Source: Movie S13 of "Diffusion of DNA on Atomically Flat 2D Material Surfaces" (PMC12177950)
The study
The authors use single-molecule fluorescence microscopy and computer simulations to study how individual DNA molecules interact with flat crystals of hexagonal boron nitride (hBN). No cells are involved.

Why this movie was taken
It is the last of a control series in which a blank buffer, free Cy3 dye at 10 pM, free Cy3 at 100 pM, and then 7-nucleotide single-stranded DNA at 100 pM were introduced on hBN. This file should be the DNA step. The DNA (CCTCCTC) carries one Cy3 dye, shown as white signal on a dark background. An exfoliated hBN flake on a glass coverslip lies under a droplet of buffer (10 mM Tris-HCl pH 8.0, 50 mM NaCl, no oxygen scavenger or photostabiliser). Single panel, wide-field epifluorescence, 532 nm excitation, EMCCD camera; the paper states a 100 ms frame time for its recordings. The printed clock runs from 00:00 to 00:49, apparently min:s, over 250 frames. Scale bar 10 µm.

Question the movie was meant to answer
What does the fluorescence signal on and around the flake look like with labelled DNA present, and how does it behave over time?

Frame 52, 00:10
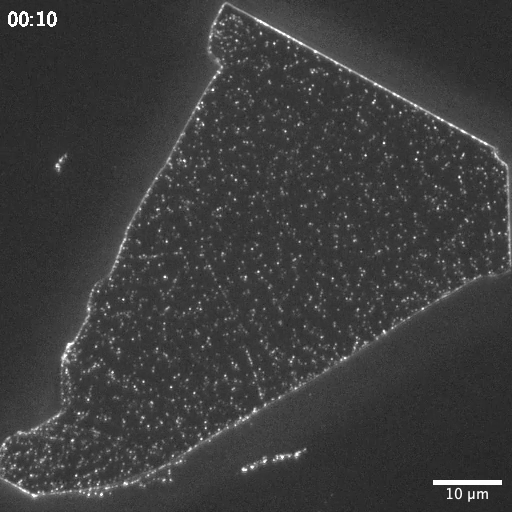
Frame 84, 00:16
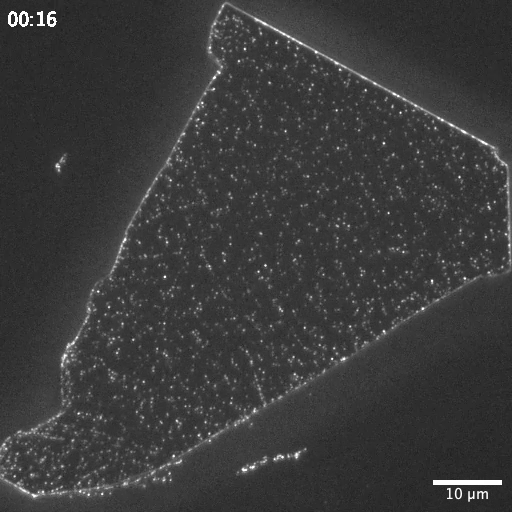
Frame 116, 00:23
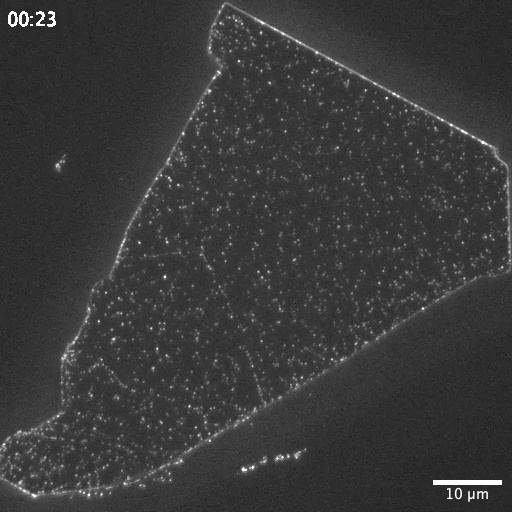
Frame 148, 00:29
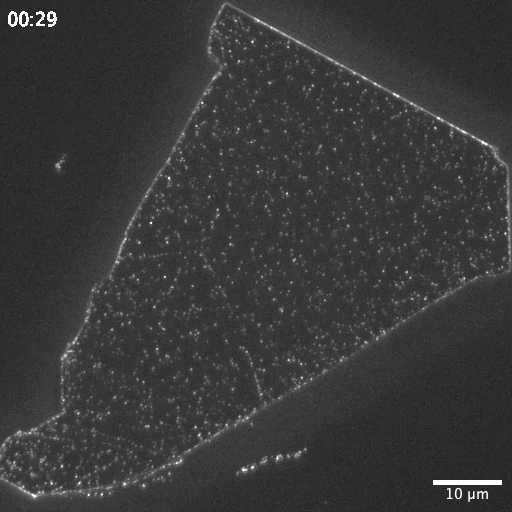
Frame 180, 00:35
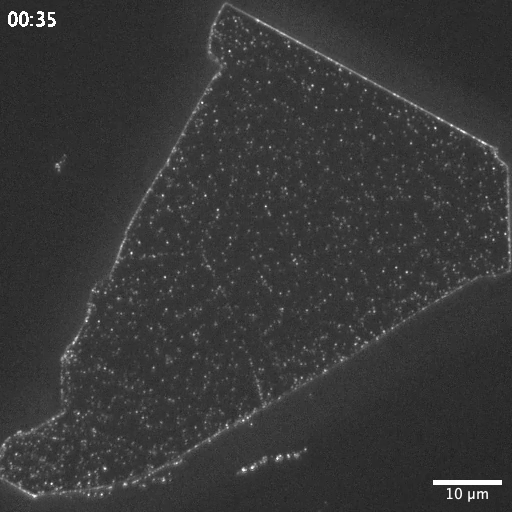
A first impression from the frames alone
A bent path fills into a nearly unbroken streak for about a second, then thins to dots. Seen: a slanting row (present since about 00:08) joins a second arm to make a chevron, clearest in frames 114-116. The inner arm then looks smeared rather than made of separate spots, unlike the face, and is broken again by frames 121-129. Inference: one or a few strands may run quickly along a step or crack within an exposure, so that a defect line acts as a one-dimensional track and not only as a row of traps. Several fixed dyes lit together would look similar. The bend matters because a strand following it would have to turn a corner.

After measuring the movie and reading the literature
Brief DNA streak may be a chance alignment
Once in a 49-second movie, for about 0.6-0.8 s, a few pinned DNA strands and about two wandering ones lined up into a bent streak on the crystal; over the rest of the movie the wandering strands showed no preference for that line, so chance alignment is more likely than a track, though not proven.

The evidence against my preferred reading comes first. The joint filling of the arm is unlikely by chance on the path chosen from the streak (p=0.0016), and comparable short interior chains were at most 1 or 2 in 48,101 flake-wide tests. This is a single event, and chance alignment is an inference, put at about 60%.

The observation itself is correct. The inner arm of a bent row of spots becomes almost unbroken in frames 114-116. These are the three most evenly filled of 250 frames on the fitted path, and windows centred on 114-117 remain the best four when the path is refitted to each window. Drift is negligible and no frames repeat.

What fills the row is ordinary material. Light in the corridor does not rise. The kymograph is dominated by fixed columns, strands held at the same sites for many seconds. Between them a few spots shift by 1-3.5 pixels per frame, near the usual mobile step (median 1.5, 90th percentile 2.8). Pinned strands and about two wanderers suffice. A run within one exposure is not needed, but the 4-pixel linking limit means it is not excluded.

A lasting track should leave a trace through the movie. Mobile steps at the arm are about as long across as along (1.27 against 1.36 pixels, n=66), whereas 3 of 3 visible lines on the flake give ratios of about 1.6 to 1.9. Outside the streak, only 24 of 703 mobile localisations lie in the arm's central bin, with peaks at both sides; 2 of 3 control lines peak at the centre. The three gaps fill independently, and with sideways freedom their joint filling is not unusual (p=0.10). None of this excludes guidance confined to the event.

The central dip and the few clear crossings (3 of 162, like the visible lines) hint that the arm is a boundary between two patches. No expected rate was computed and there is no AFM of this flake, so this stays a rival.

The free-dye movie of the same flake shows no line there. The source paper, the nearest work I opened, already describes trapping, boundaries, linear motion and bending at a ribbon junction, shows this flake in Fig S7d, and warns that 100 pM gives overlapping spots. I found no mention of this chevron.

Verdict: the streak is seen; a one-dimensional track is not supported; cause untested; interest low. Sparser labelling with AFM of this flake would settle it.

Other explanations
1. A step or crack guiding strands in one dimension during this event (about 18%). For: the chevron row recurs; gap spots stayed within about 0.8 px of the line for 2-3 frames each; fixed-path p=0.0016. Against: no anisotropy (n=66) and no central occupancy (24 of 703) over the movie, in tests that detect real lines.

2. The arm is a boundary between two patches of mobile DNA, visited from both sides (about 18%). For: a dip on the line with lobes either side, and 3 clear crossings in 162 nearby mobile steps, similar to the visible lines (0 of 67, 0 of 42, 1 of 129). Against: the expected crossing rate without a barrier was not computed and there is no AFM of this flake. A boundary could coexist with chance alignment, and is a barrier and not by itself a track.

3. Leftover free Cy3, added to this flake earlier, smearing along the arm (about 3%). For: free dye is described as blurred. Against: corridor light did not rise, discrete spots are found in the gaps, and no line stands out in the Cy3 movie.

4. Drift, focus or duplicated frames, or only fixed dyes lighting together (about 1%): drift and repeats checked; gap spots change position. Compression may add smoothness.

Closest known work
PMC12177950 (opened; the source paper, and the nearest). Same: Cy3-labelled ssDNA on hBN, trapping, step-limited domains, linear motion along a line, turning at a ribbon junction. Differs: those are followed molecules at low density or on a ribbon, not a momentary filled row at 100 pM. Left as new: only this one unexplained brief event, with no shown mechanism.

PMC13195644 (opened, passages only): ATTO647N-ssDNA photophysics at hBN, citing defect-mediated DNA diffusion; no bent streak in the passages returned.

PMC6787186 (abstract only): ssDNA stretching on patterned graphene/hBN.

PMC4525374 (abstract only): simulated C60 confinement on a graphene nanoroad; no DNA, no microscopy.

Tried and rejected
A straight-line filter gave no output and was dropped. The first connected-component search included the rim and was redone with a tighter mask. Core fraction with a refitted path did not single out frames 114-117, which weakens the light-rearrangement point. A single-frame search between site pairs about 20 px apart found bridges with an equal or higher minimum in 16 of 18,480 tests, 11 of them at two site pairs; only 2 were also as even. Best-angle anisotropy at the arm (1.16) is ordinary against 92 random places (30% as high or higher). The streak searches in S1 and S2 were uninformative. S10 and S11 were not opened; their panels are nearly dark. Not run: a trap-and-diffuse simulation of chance alignments, and an expected crossing rate.

